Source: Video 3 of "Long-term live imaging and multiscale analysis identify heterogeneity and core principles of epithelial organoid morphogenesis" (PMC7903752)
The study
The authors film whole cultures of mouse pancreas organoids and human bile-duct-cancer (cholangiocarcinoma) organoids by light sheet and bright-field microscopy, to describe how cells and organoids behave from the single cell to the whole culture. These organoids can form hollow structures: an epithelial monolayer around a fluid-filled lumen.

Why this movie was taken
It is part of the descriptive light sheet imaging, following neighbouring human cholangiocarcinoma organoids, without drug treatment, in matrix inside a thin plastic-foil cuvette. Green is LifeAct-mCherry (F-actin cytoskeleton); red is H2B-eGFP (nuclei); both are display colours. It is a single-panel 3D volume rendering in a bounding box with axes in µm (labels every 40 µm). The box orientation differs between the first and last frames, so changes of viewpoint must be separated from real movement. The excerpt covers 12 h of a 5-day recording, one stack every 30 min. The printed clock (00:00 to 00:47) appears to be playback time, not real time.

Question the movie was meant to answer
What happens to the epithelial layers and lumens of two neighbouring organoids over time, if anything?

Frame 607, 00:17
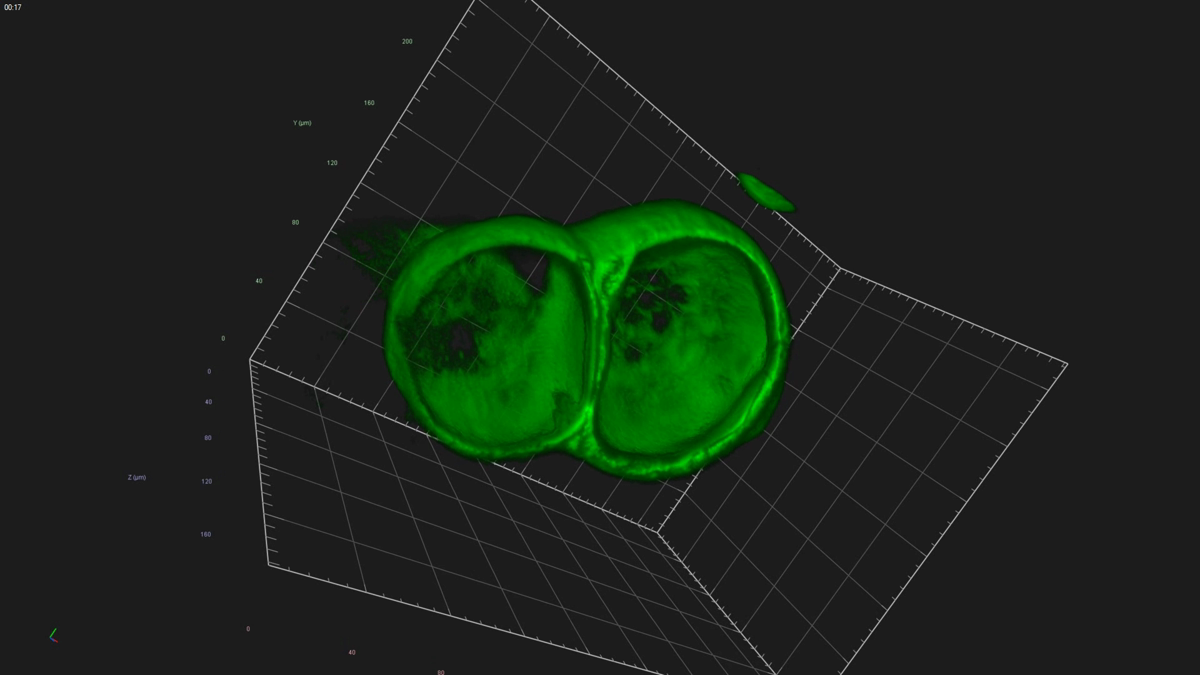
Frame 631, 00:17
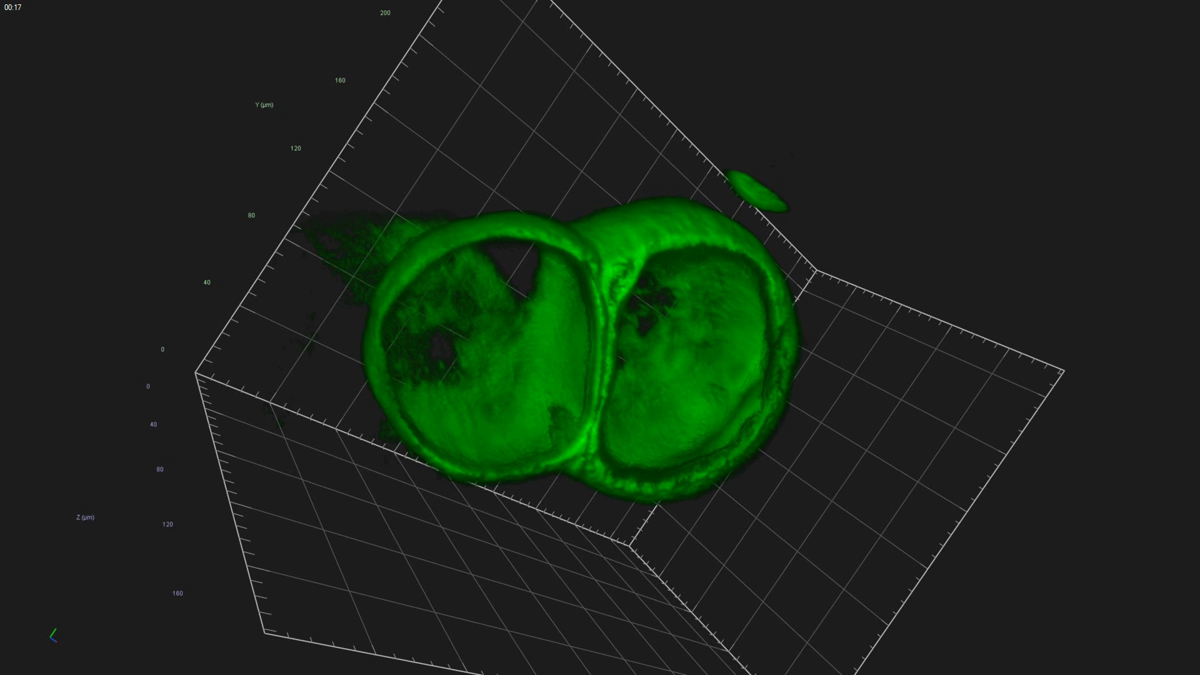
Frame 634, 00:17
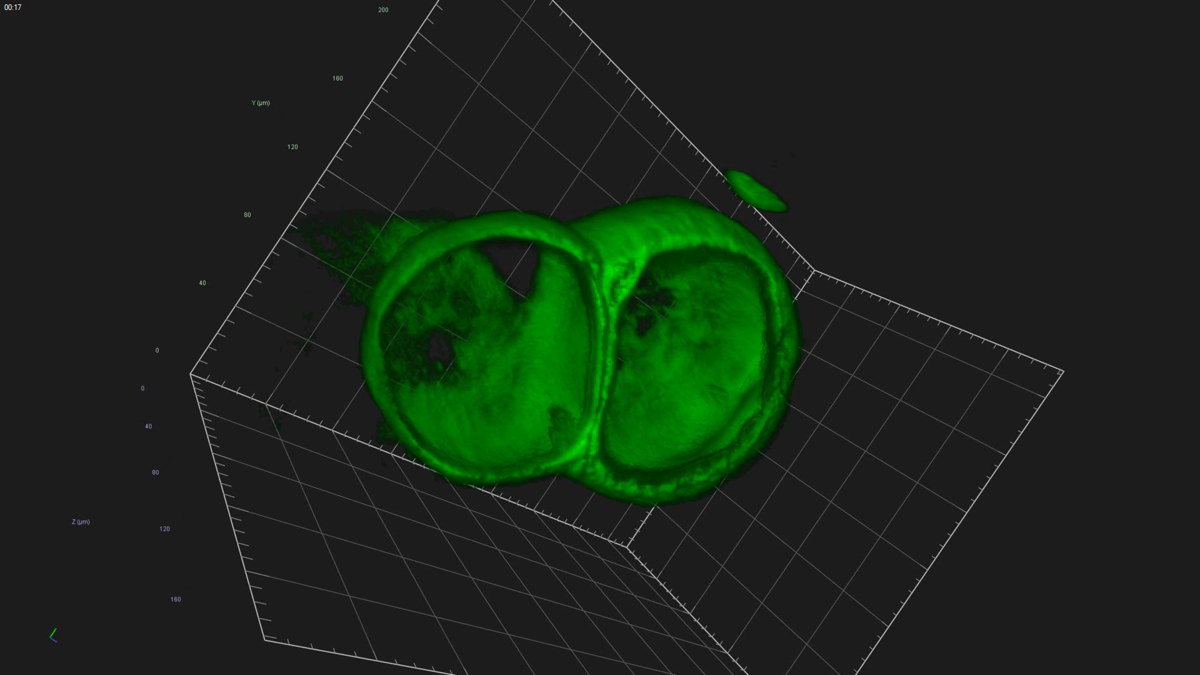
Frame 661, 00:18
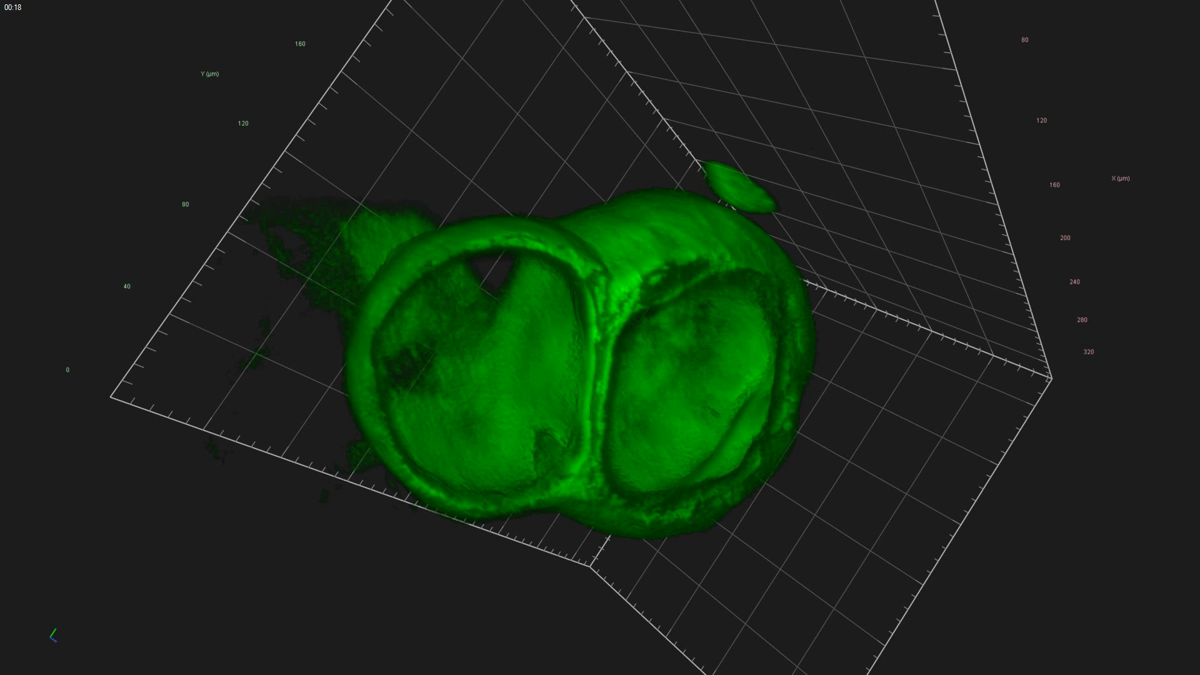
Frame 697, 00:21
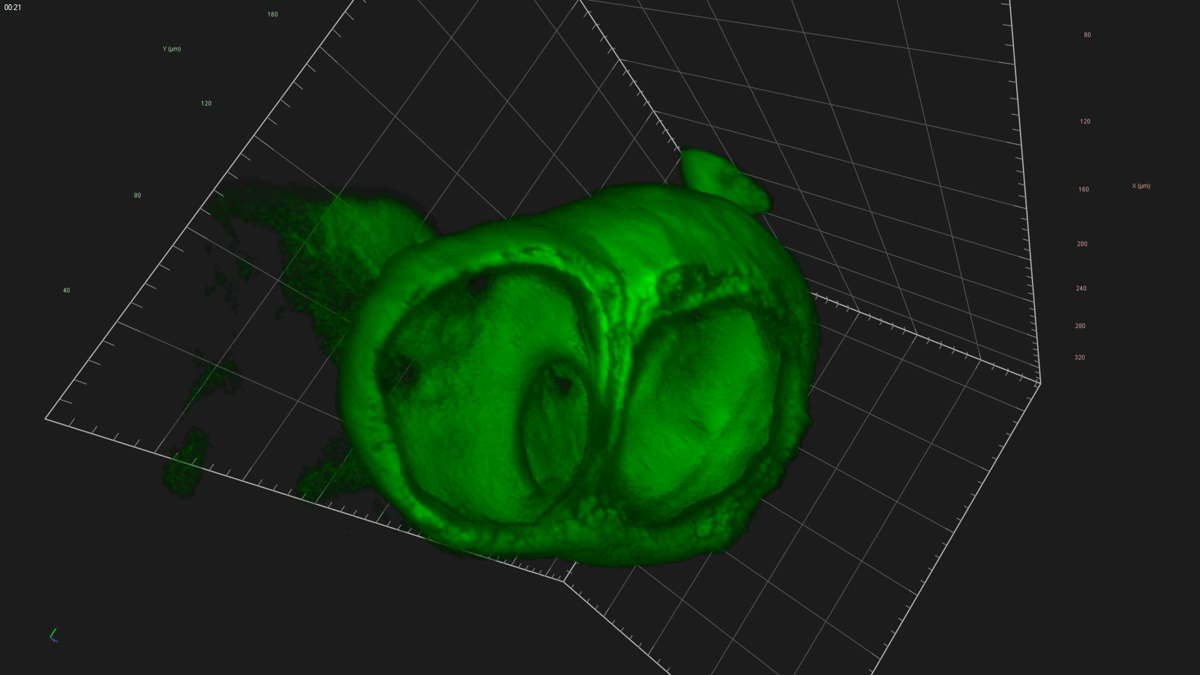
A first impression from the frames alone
A persistent actin-poor patch marks the neighbourhood of the breach long before it opens. A ragged patch with weak LifeAct sits in the same corner from early in the forward replay (about frame 516) to 00:19, while the septum around it stays bright. The hole then opens right beside it at 00:20. In H2B, two whole nuclei show through this patch with little actin over them. If the patch is real, the breach site is specified many hours ahead by a local cortical or junctional weakness, or by a geometric stress focus where three walls meet. It is one event, and the hole starts beside the patch rather than in it, so cause is an inference.

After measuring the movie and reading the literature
Dark corner near organoid fusion hole probably rendering
In the one fusion filmed, a dark spot sits near where two tumour organoids later open into each other, but it is no darker than the dim border along the dividing wall and the hole opens in the brighter wall beside it, so it is not evidence that the opening site was weak in advance.

Two hollow bile-duct-cancer organoids share a double-layered septum, which opens into a hole that widens. The first reader proposed that a spot poor in F-actin marks the breach hours ahead. The tests this needs, raw LifeAct at matched depth and several fusions, could not be run: there is one event, seen only as a rendering.

The spot is visible. It lies at the lower corner of the septum, on the smaller lumen's side, from clock 00:00 to 00:19, at 0.59-0.73 of nearby wall brightness in 33 of 33 sampled frames. At 00:20 an oval hole appears immediately above it, touching it. Nuclei there look bare red in the two-colour replay, which is the same data again, not a repeat.

The claim that the surrounding septum stays bright fails. A dim band follows its edge at 0.58-0.70 of the far wall in 5 of 6 frames and 0.84 in the sixth, close to the patch. The patch outline runs into the rim contour, and before clipping a similar sharp loop bounds a window seen through the near wall. The ragged edge may therefore be where the renderer switches from one surface to another. Against that, allowing for camera drift, the edge roughly travels with the tissue rather than the clipping plane, and the nuclei are untinted. Weak apical LifeAct over one or two cells may contribute.

The patch is not specific. Both lumens hold larger, darker regions where no hole is seen, and bare nuclei occur elsewhere, 2 to 24 objects per frame in frames 833-887. Video 4 shows many LifeAct-poor windows. At 00:19 the wall that will open reads about 111, against 84 in the patch and 133-140 in control wall. The hole thus starts in brighter wall beside the patch. That site's own mild dimming could be curvature, shading or thinning; its history is unmeasured.

The paper reports an opening within an hour of contact, then expansion. Its Fig. 2 shows the patch, unlabelled, at 80.0 h and the hole above it at 82.0 h; the projection shows a bright lower notch, though it sums depth. No passage read discusses what sets the site. Related work links lumen fusion to pressure and adhesion, and monolayer rupture to stress and keratin.

I judge the patch mainly a rendering effect at a concave corner (about 0.6), with real but unrelated low LifeAct next (about 0.3). Marking of the breach is unlikely (about 0.05). The printed clock seems to count 48 stacks, so the lead time is itself uncertain, about 5 or 10 h.

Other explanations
1. Truly low apical LifeAct over one or two cells (low reporter expression or bulging nuclei), unrelated to the hole: about 0.3. For: bare nuclei, roughly wall-fixed position. Against: brightness close to the rim band; no raw stacks.
2. Real local weakness or three-wall stress focus that sets the breach site: about 0.06. For: 1 of 1 hole opens beside the patch; the hole site is mildly dim one time point before. Against: the hole starts in brighter wall beside it; other dim areas do not open; n = 1; adjacency on a small septal face is easy by chance (not calculated).
3. Light attenuation or depth loss alone: about 0.04. For: large far-wall dark areas are probably of this kind. Against: the patch edge is sharp next to lit wall.
Noise or compression is excluded: the patch lasts about 20 clock steps and shows again in a second replay of the same data, which is not an independent repeat.

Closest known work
Nearest: PMC7903752 (source, opened in passages): same event and opening; no predictor of the site in the passages read. What would be left as new is only the patch as predictor, which is not supported here.
PMC12238380 (opened in passages): lumen fusion in MDCK, pancreatic and epiblast organoids; junctions between neighbouring lumens break with rising pressure, and lower adhesion speeds fusion. Same: lumen merging. Differs: lumens within one cyst; no low-actin site seen in advance in the passages read.
PMC6514079 (opened in passages): a ROCK inhibitor prevents fusion of chicken gut organoids. Same: organoid fusion. Differs: no septal opening site.
PMC11525174 (opened in passages): rupture of stretched MDCK monolayers; most cracks start at free edges, keratin dominates strength. Differs: single stretched sheet, no prior actin patch in the passages read.
PMC8097322 (abstract only): airway organoid fusion into tubes.

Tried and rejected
Automatic patch segmentation: means usable, areas unstable and dropped. Test that the patch is carried by the clip plane: came out against, since its edge travels roughly with the wall. The intended static-camera check failed because the view drifts slowly from frame 411 to 501, so drift was measured instead. Frame noise: rejected by persistence. Replicate fusions in Videos 1 and 4: not resolvable. Bare-nuclei detection uses one hand-set threshold, includes off-tissue objects and merged nuclei, and is a rough count. Literature searches returned no low-actin predictor of an organoid breach. Not run: raw intensity at matched depth, other fusions, chance of adjacency, earlier history of the hole site.

